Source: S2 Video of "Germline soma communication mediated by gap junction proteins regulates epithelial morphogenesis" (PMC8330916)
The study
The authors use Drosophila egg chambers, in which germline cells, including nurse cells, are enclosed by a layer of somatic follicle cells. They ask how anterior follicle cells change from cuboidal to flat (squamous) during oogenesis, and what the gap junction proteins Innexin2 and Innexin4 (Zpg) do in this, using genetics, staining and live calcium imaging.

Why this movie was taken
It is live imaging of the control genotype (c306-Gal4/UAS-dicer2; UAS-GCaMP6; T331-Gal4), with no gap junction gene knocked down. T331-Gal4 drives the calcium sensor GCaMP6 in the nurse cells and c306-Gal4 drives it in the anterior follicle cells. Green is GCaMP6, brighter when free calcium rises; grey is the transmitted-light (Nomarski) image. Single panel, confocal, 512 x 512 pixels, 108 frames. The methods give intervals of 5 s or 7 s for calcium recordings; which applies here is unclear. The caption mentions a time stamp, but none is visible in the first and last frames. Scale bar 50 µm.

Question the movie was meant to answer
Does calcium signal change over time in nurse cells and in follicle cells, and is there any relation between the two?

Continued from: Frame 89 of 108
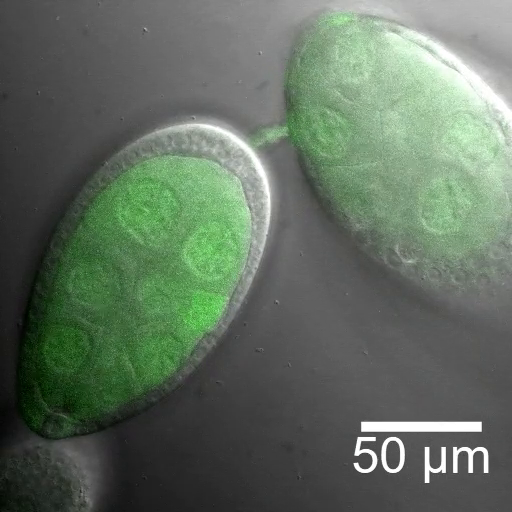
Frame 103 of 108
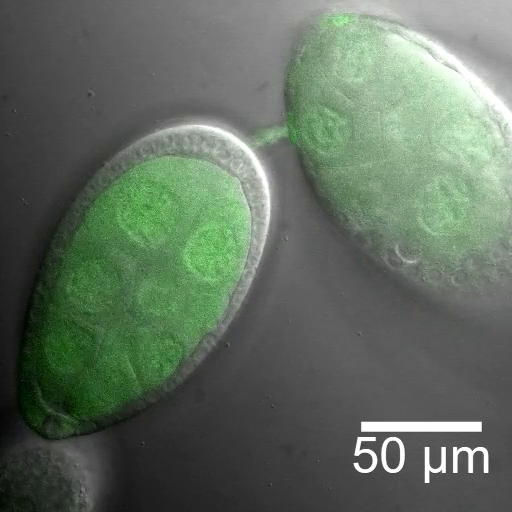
The nurse cells are mostly clearing calcium, with one moderate new transient near the middle chamber's pole. The wedge-shaped cell ends its long transient: GCaMP6 dims slightly by frame 91, falls sharply by 93–94 and is close to its neighbours' level by 96–98. Having risen at frame 78, it stayed high for about 70–105 s, so its release or entry probably outlasted that of the brief surges before pumps caught up.

The nurse cell reaching toward the pole fires a third time, brightening over frames 95–98, bounded by membranes on both flanks, and returning almost to baseline by frame 103. It is weaker than its two earlier transients, and this time its posterior neighbour shows no surge. The ordered firing of this pair is therefore not obligatory; perhaps a smaller discharge passes too little calcium or IP3 to reach threshold next door, or the pair was never driving one another.

The older chamber's nurse cells stay quiet. At frame 102 a somatic cell where the stalk joins the chamber, the site of the frame-55 flare, flashes for a single frame and is back near baseline at 103. The nurse cell beneath does not respond. The rim patch persists, and the middle chamber's tip shows no rise with the new germline transient.

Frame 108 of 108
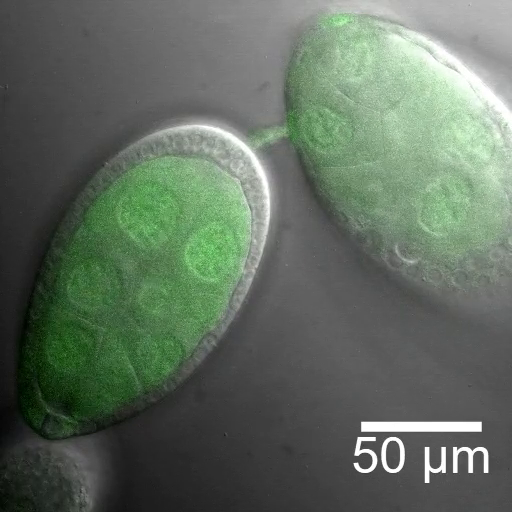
The nurse cells are settling back towards baseline, and no new transient starts in either chamber. In the middle chamber, the cell reaching toward the pole loses the last remnant of its third transient, and the nuclei of the posterior nurse cells dim a little. This fits gradual calcium clearance, although the changes barely exceed frame-to-frame flicker. The posterior nurse cells' nuclei stay brighter than their cytoplasm, without a wave; steady nuclear sensor enrichment may explain this as well as raised calcium.

The older chamber's rim patch persists almost unchanged, and neither the stalk nor the middle chamber's tip changes clearly.

Across the movie, calcium varies in both tissues: nurse cells fire often, sometimes in neighbour-to-neighbour order, and anterior follicle cells fire rarely. One follicle cell and the nurse cell near it rose and fell together around frames 79–83, but other follicle flares left the nurse cells flat and most nurse-cell surges had no follicle partner. With one focal plane, few follicle events and no perturbation here, gap-junction coupling is suggested once but neither demonstrated nor excluded.

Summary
Each chamber's nurse cells share cytoplasm through ring canals inside a follicle epithelium, yet calcium transients mostly rose within single nurse cells with sharp borders. The 108 frames last about 9–12.5 min at 5 or 7 s each; two companion recordings carry stamps averaging 8 s per frame because images were dropped, so the true span could be nearer 14 min. GCaMP6 typically rose within a few frames, then fell over tens of seconds. This fits fast release or entry followed by slower pumping.

In the middle chamber, one flank cell fired briefly at frame 7 and again, for much longer, from frame 52 to about 70. An anterior pair fired at frames 9–10 and again in the same order around frames 38–53; its first member fired alone around frames 95–99. A central cell rose slowly around frames 23–31, the cell beside the pole fired around frames 58–64, and a wedge-shaped cell fired around frame 55 and again at frames 78–93. In the older chamber, nurse cells fired around frames 13–17, 30, 32–37 and 80–83, with small local flares at 60–61 and 66–74.

Its anterior follicle rim stayed bright as a broad arc until frames 23–26, when both arms faded and left a patch. One rim cell fired at frames 6–7, 65–77 and 79–83; a somatic cell at the stalk flared at frames 55–57 and flashed at 102. The middle chamber's tip spot faded over the first 30 frames.

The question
Partly answered. Calcium signal clearly changes in nurse cells (frames 7, 13–17, 30–33, 38–53, 80–83) and, less often, in follicle cells (6–7, 23–26, 55–57, 65–83, 102). One sequence suggests a relation: a follicle cell fired at frame 65, the rim by the stalk and the nurse cell beneath crept up from about frame 66, and at frames 79–83 that nurse cell surged while the follicle cell rose and fell in step. Against a fixed relation, the flares at frames 6, 55 and 102 left the nurse cell beneath flat, and major nurse-cell surges at frames 30 and 52 had no visible follicle counterpart. One matching episode could be chance, and the shared peak gives no direction. A companion recording with zpg knocked down shows nearly flat, dim nurse-cell signal while follicle cells still fire, so Zpg probably matters for the germline transients themselves; this movie alone neither proves nor excludes coupling across the boundary.

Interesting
1. Several nurse-cell rises begin on the follicle-facing side (frames 13, 52, 80). Others begin on the posterior side (14) or enter from the edge of view (32–33, 66–67), and one flare stayed at a nurse-cell border (60–61). The follicle-facing cortex may hold entry channels, dense ER or a follicle-derived trigger, but it is not the only start site. I am fairly sure that starts are local, unsure of the cause. Fast volumetric imaging, calcium-free medium, and IP3-receptor or Zpg knockdown would test it.

2. The anterior pair fired twice in the same order, with half-rise lags of under one and about five frames; a third, weaker firing of the first cell had no follower. This could reflect a messenger building to threshold in the second cell, or independent firing; three episodes leave me unsure. IP3 uncaging in one cell, and longer recordings compared with shuffled timings, would test it.

3. Quiet nurse cells in the middle chamber sit higher at frames 90–108 than at 35–41, most clearly in the posterior, without a similar rise in the older chamber. Resting calcium may be climbing, perhaps through imaging stress or unfinished recovery from the activity around frames 52–70, or focus may have shifted. I am moderately sure of the rise. A ratiometric sensor and lower illumination would test it.

